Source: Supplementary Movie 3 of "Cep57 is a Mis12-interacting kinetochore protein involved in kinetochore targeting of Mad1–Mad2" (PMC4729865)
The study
The authors use siRNA to deplete Cep57, a protein known from centrosomes and microtubules, in cultured human cells, and test whether it has a role in the spindle assembly checkpoint, in the timing of mitosis and in chromosome segregation.

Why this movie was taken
It is the control for live imaging of mitosis without any spindle drug. RPE1 cells (a human cell line) were co-transfected with negative control siRNA and an H2B-GFP vector for 60 h; a matching movie shows cells given Cep57 siRNA. H2B-GFP (green) labels histone, so it shows chromatin and chromosomes; spindle, kinetochores and cell outlines are not labelled. Single panel, one field of view; brightness can differ between cells because the marker is transfected. One frame every 3 min, 24 frames; the printed clock (h:min:s) runs from 0 to 1 h 09 min. Played at 5 frames per second. Scale bar 5 µm.

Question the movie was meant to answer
In a control cell, how do the chromosomes behave through mitosis, how long do the stages take, and how are the chromosomes distributed to the daughter cells?

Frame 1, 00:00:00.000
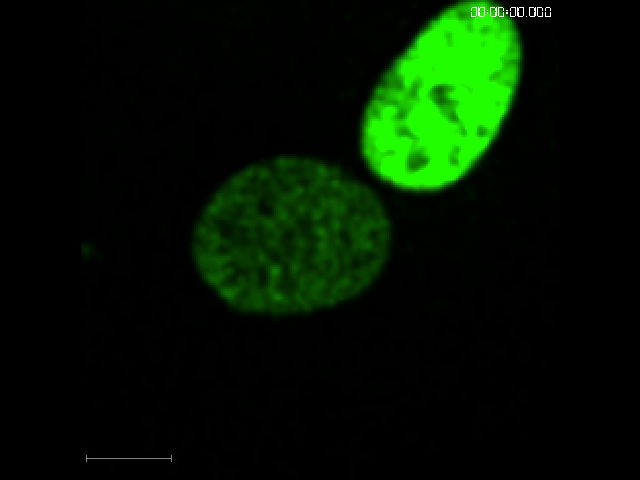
Two RPE1 cells are shown here before division, each with its genome still enclosed in a single nucleus. Only histone H2B-GFP is visible, so chromatin stands in for the whole mitotic machinery. Normally, Cdk1-cyclin B drives chromosome condensation and nuclear envelope breakdown, and then spindle microtubules capture the kinetochores and bring the chromosomes to the cell equator. Unattached kinetochores keep the spindle assembly checkpoint on, restraining APC/C-Cdc20. Once all are attached, the APC/C triggers destruction of securin and cyclin B, separase cuts cohesin, and the sister chromatids part. This control keeps its Cep57, so it sets the normal timing and segregation accuracy against which depleted cells are judged; checkpoint activity itself must be inferred from when anaphase starts.

The dimmer nucleus, about 11 by 9 µm, has a smooth oval edge, which suggests its envelope is intact. Its chromatin forms a fine, granular mesh without separate chromosomes, fitting G2 or perhaps the first condensation of prophase; one frame cannot separate these. The brighter neighbour also looks like interphase, with chromatin-poor gaps that are probably nucleoli. Its stronger signal most likely reflects greater uptake or expression of the transfected H2B-GFP rather than more DNA, and saturation hides its finer chromatin texture.

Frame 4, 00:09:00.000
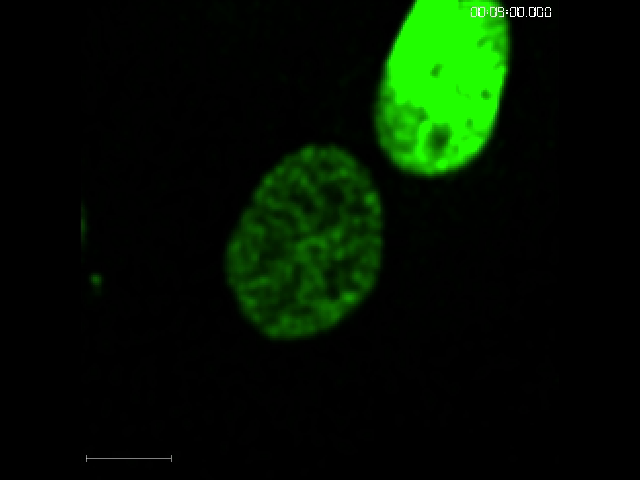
The dimmer cell is now in prophase: over nine minutes its chromatin has gathered from a fine mesh into short, winding threads with clearer gaps between them, first hinted at by 3 min and plain by 6 to 9 min. This settles the earlier choice between G2 and prophase. Condensin, activated by rising Cdk1-cyclin B, probably drives the compaction by looping and stiffening each chromatid pair. The threads still fill a smooth oval, some lying along its rim, so the envelope probably still holds and spindle microtubules have not yet reached the kinetochores.

The same nucleus swings its long axis by about 60°, nearly all of it by 6 min, while staying close to 12 by 9 µm, so it turns or reshapes with little shrinking. Nuclear rotation during prophase is known from other work (PMC10791920); dynein on the envelope pulling along microtubules, or the cell beginning to round, could drive it here. The neighbour also shifts but keeps its nucleolus-like gaps and shows no threads, consistent with interphase.

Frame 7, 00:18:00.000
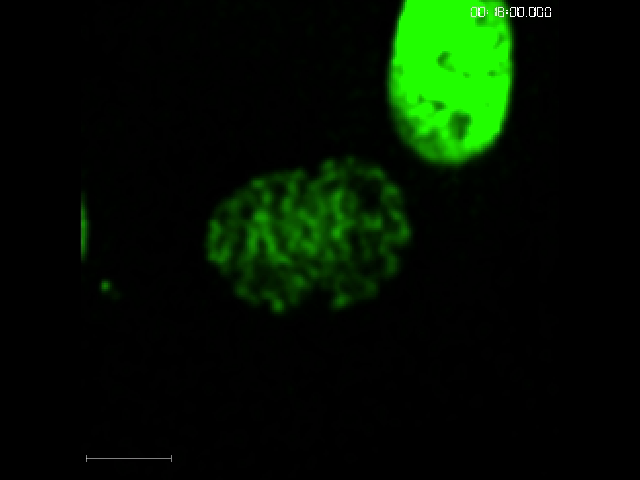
The dimmer cell is leaving prophase, and its nuclear envelope has probably broken down between 15 and 18 min. Its chromatin threads have thickened, with wider dark gaps, fitting continued condensin compaction. The nucleus first swings its long axis back by about 55°, almost to where it began, and one side flattens into a shallow dent at 12 min. The edge is still fairly smooth at 15 min, but by 18 min it is ragged, with notches on opposite sides dividing the chromatin into two lobes.

In other human cells, dynein on the envelope pulls it along centrosomal microtubules, folding it near the centrosomes and helping to tear it. RPE1 centrosomes usually sit at the two ends of the shortest nuclear axis before the envelope opens (PMC10791920), and the notches lie at about those places. They could therefore mark two separated centrosomes, but this is a guess because neither centrosomes nor envelope are labelled; chromosomes moving away from a weakening lamina could look similar. The chromosomes still spread over about 12 by 8 µm, with no gathering toward an equator, so the breakdown time stays tentative. The neighbour stays in interphase.

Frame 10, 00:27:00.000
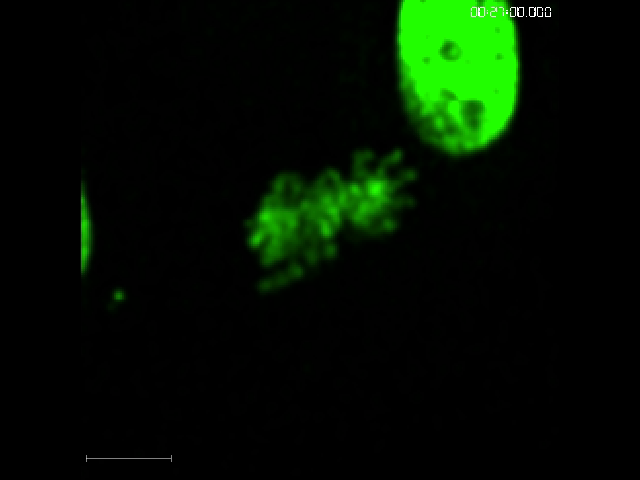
The cell is now in prometaphase, with its spindle gathering chromosomes toward a future equator. The nuclear oval is gone by 21 min, when chromosomes lie in two ragged clusters with arms splayed outward, so the envelope no longer holds them. By 24 min the clusters have drawn into a bent band, and by 27 min it is straighter, about 11 µm long and 4 to 5 µm wide, with arms sticking out from both faces. Such quick narrowing fits microtubules capturing kinetochores, with motors and polar ejection forces pushing arms outward. The earlier notches deepened on opposite sides of the forming band, which supports centrosomes there, though still unlabelled.

Alignment is incomplete: one rod-like chromosome lies just off the band, and the band is still uneven. Any kinetochore not yet properly attached would keep the checkpoint on, and no sister separation is visible. The neighbour remains in interphase.

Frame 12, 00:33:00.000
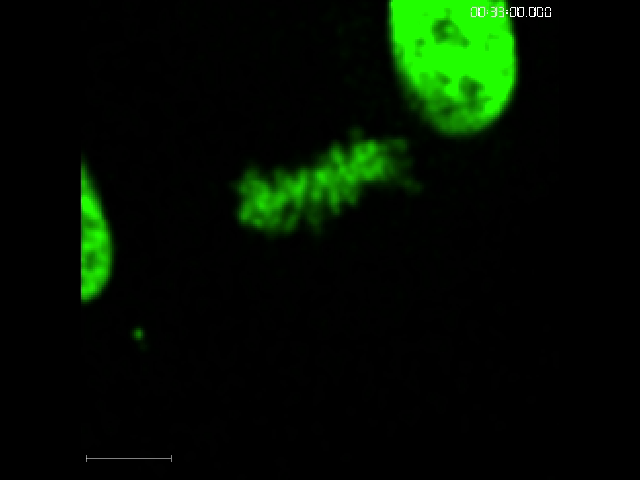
The cell has nearly finished congression, and its chromosomes now form a metaphase-like plate. The rod-like chromosome that lay off the band at 27 min is no longer separate by 30 min. It has most likely been pulled into the plate, where an arm still juts out on that side, although a shift out of focus could also hide it. The plate keeps its length of roughly 10 to 11 µm but narrows mostly by 30 min, to about 3 to 4 µm including arms. Balanced pulling on sister kinetochores, with polar ejection forces on the arms, probably holds it there. The plate as a whole moves about 1.7 µm, roughly along the presumed spindle axis, while the bright neighbour moves about 1.2 µm the same way, so either the spindle or the whole cell may be shifting.

By 33 min many chromatin ridges run across the plate, roughly along the presumed spindle axis, but no clear gap parts the sisters. Cohesin therefore probably still holds them, and the checkpoint may be only just switching off. A few arms stray at one end, so full attachment is unproven. Alignment has taken about 12 to 18 min since the likely time of envelope breakdown. The bright neighbour stays in interphase.

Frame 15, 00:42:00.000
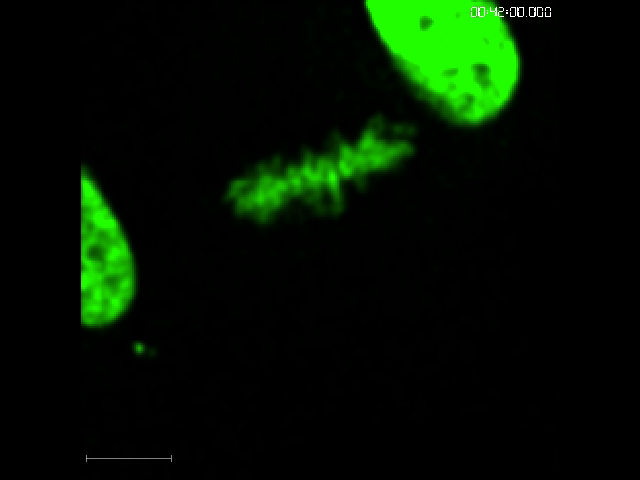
The cell holds in metaphase, its sister chromatids still together at the equator. The plate keeps nearly the same tilt, suggesting a stable spindle axis. Its core tightens slightly, most clearly by 39 min, while the whole stays about 11 µm long, reaching about 12 µm at 42 min as arms splay at one end. The arms on both faces rearrange between frames, and those that strayed at one end at 33 min are gone by 39 min. Pulling on sister kinetochores and polar ejection forces probably keep the chromosomes jostling, but 3 min sampling is too coarse to follow oscillations of individual pairs.

No continuous gap splits the plate by 42 min, so anaphase has not begun, some 24 to 27 min after the likely time of envelope breakdown. Either a few kinetochores still sustain the checkpoint, or it is already satisfied and APC/C-Cdc20 is still lowering securin and cyclin B; H2B-GFP cannot distinguish these. The bright neighbour and a third nucleus now further into view both remain in interphase.

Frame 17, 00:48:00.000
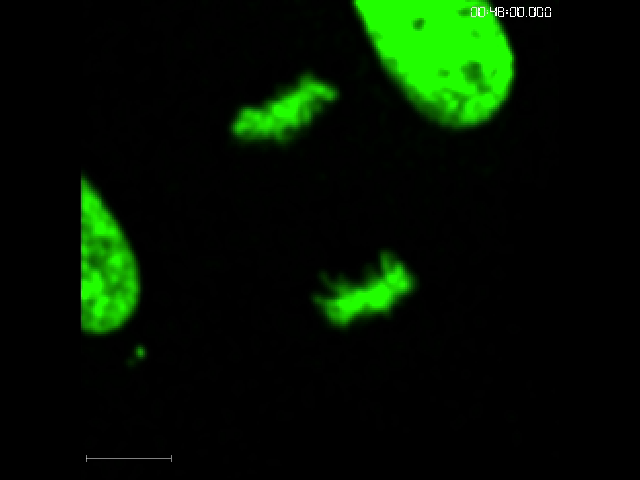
The cell has entered anaphase and pulled its sister chromatids into two separate sets. A clear gap splits the plate by 45 min, so onset falls between 42 and 45 min, about 24 to 30 min after the likely time of envelope breakdown. The checkpoint had presumably been satisfied by then, with APC/C-Cdc20 freeing separase to cut cohesin.

The sets lie about 6 µm apart at 45 min and 12 µm at 48 min, parting at nearly 2 µm/min. Arms trail toward the midzone, as expected when kinetochores lead poleward. Shortening kinetochore fibres probably begin this, but 12 µm likely also needs spindle elongation. By 45 min one set already lies about 5 µm from the old plate and the other only about 1 µm, so the whole spindle may have shifted as the sisters parted.

Each set shrinks to about 6 to 7 µm long and brightens, fitting tighter chromatin packing, though focus may contribute. No bridge or lagging chromosome is visible in this plane, consistent with accurate segregation. Both neighbours stay in interphase.

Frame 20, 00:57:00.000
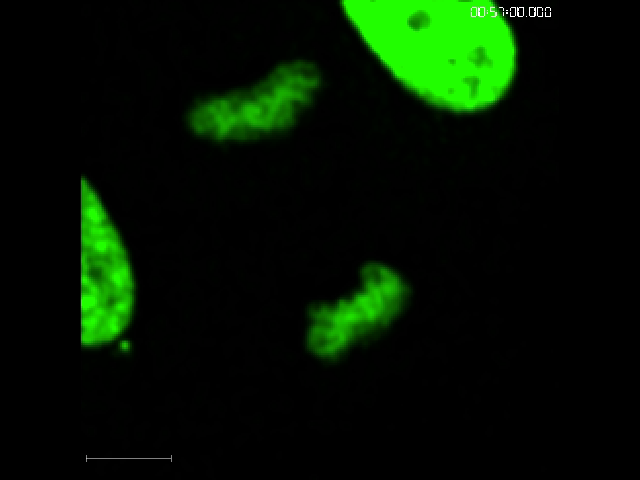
The cell has passed from anaphase into telophase, and its two chromosome sets are beginning to loosen into daughter nuclei. Poleward movement is almost over: the sets part from about 12 to 13.5 µm, most of it by 54 min, far slower than the earlier 2 µm/min. The remaining separation probably comes from late spindle elongation or the daughters moving apart.

Each set is smallest at 51 min, when the trailing arms have drawn into dense bars. This may reflect chromosomes crowding together more than denser chromatin, since electron microscopy of other RPE1 cells finds chromosome volume already rising in late anaphase (PMC11346515). By 57 min, 12 to 15 min after anaphase onset, both sets are broader, dimmer and mottled, with smoother edges. This fits decondensation as falling Cdk1 activity lets phosphatases reverse mitotic phosphorylation, with envelope probably re-forming around each mass. Focus could contribute to the dimming, but the third nucleus's steady signal argues against general bleaching.

No chromatin lies between the sets in this plane, strengthening the case for clean segregation. The small H2B-positive dot stays beside the third, interphase nucleus, so it is probably not a product of this division. Cytokinesis cannot be judged here.

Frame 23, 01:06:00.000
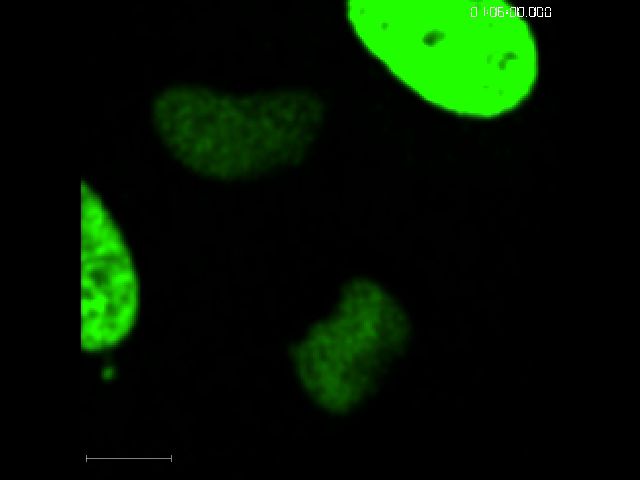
The two daughters are rebuilding their nuclei as late telophase passes into early G1. From 57 to 66 min each chromatin mass widens from about 3 to 5 µm, while the bars and strands at 57 min soften by 60 min and give way to a fine, even grain within a smooth edge. Chromatin is probably decondensing inside a resealed envelope, with nuclear import swelling it. Spreading the same H2B through more volume would explain the steady dimming, since the neighbours do not fade.

The daughter nuclei stay about 14 µm apart, so segregation movement is over. One is longer and dimmer, more likely because of flattening or focus than unequal DNA, though this single plane cannot count chromosomes. No bridge or micronucleus accompanies either daughter. Both remain indented, without clear nucleoli, so nuclear remodelling looks unfinished 21 to 24 min after anaphase onset.

The H2B-positive dot shifts around the third nucleus, staying beside it, perhaps as that cell's micronucleus.

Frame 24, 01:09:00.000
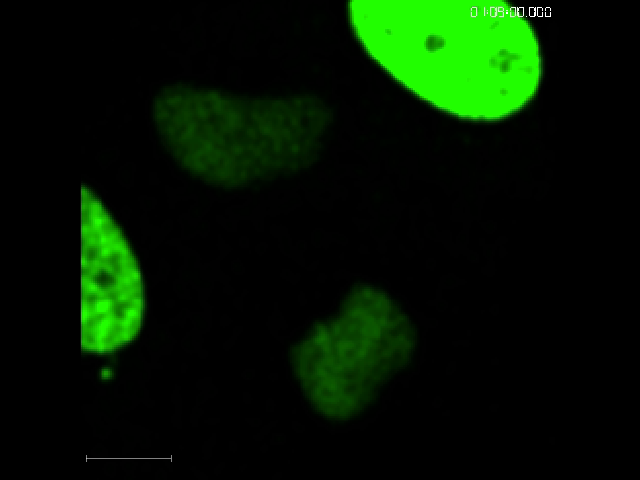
The daughters continue their slow return to interphase in early G1, with little change in the last 3 min. The longer daughter's nucleus stretches slightly, from about 10 to 10.5 µm, and both daughters dim a little while keeping an even grain. This fits continued decondensation and import-driven swelling, although a step this small could partly be focus. Neither nucleus has lost its indentation or shows a clear nucleolus, so rebuilding is unfinished 24 to 27 min after anaphase onset.

For this one control cell, the likely envelope breakdown to anaphase took about 24 to 30 min, including several minutes with a formed plate. That is compatible with a checkpoint that waits for attachment and is then satisfied, but does not test its strength. Each daughter received one compact chromatin mass, with no laggard, bridge or micronucleus seen in this plane. Exact chromosome number and completion of cytokinesis remain unknown. These are the values against which the Cep57-depleted cells can be compared.

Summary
In mitosis, condensed chromosomes attach to a spindle, and the checkpoint delays sister separation until attachment is satisfied. Here H2B-GFP shows the chromosomes; the spindle, envelope and checkpoint are inferred. One RPE1 cell condensed its chromatin from a fine mesh into threads by 6 to 9 min, while its nucleus swung its long axis by about 60° and back. Its envelope probably broke down between 15 and 18 min, when the smooth nuclear edge was lost, and the oval was gone by 21 min. Chromosomes gathered into a band by 27 min and a metaphase-like plate by 30 to 33 min, which held until 42 min. Sisters had separated by 45 min, presumably after APC/C-Cdc20 activated separase. The sets moved from about 6 to 12 µm apart by 48 min, were smallest near 51 min, then began decondensing. By 66 to 69 min two daughter nuclei had formed with fine-grained chromatin, probably in early G1. The bright neighbour, and a third nucleus once it was in view, stayed in interphase.

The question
The movie answers the question clearly for chromosome behaviour and stage timing in one control cell, and partly for distribution. Prophase was plain from 6 to 9 min. Congression ran from about 15 to 18 min until 30 to 33 min; metaphase lasted about 9 to 15 min; and anaphase began between 42 and 45 min. Breakdown to anaphase therefore took about 24 to 30 min, and telophase was evident by 57 min. The frames from 45 to 69 min show two chromatin masses with no laggard, bridge or daughter micronucleus in this plane. In the matching Cep57 siRNA movie, the same landmarks in one cell lie only about 12 to 18 min apart, and chromatin is left outside the main sets; one cell each cannot establish the effect. Exact chromosome numbers, cytokinesis and checkpoint strength remain unknown.

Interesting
1. The plate at 42 min lies about 4 µm from the earlier nuclear centre, and by 45 min the midpoint between the sets has already moved roughly halfway back. The spindle may sit off-centre and recentre as anaphase begins; in other human cells, dynein recruited by cortical NuMA can pull the spindle (PMC6037482). The bright neighbour moves the same way as the plate, so whole-cell movement could explain the first shift, but it does not share the return, and the third nucleus moves the opposite way, which argues against simple drift. The mechanism is a guess. Label membrane and tubulin, then perturb cortical dynein.

2. The notches at 18 min lie on opposite faces of the later plate, near the ends of the short nuclear axis where RPE1 centrosomes usually sit (PMC10791920). Centrosomes may help open the envelope and set the spindle axis; confidence is moderate. Image centrin with a lamin or envelope marker, and inhibit dynein.

3. An H2B-positive dot keeps close to the third, interphase nucleus. It could be a micronucleus from an earlier segregation error in control cells, or debris; confidence is low. Take z-stacks with DNA, lamin and centromere labels, and count dots in untransfected cells.

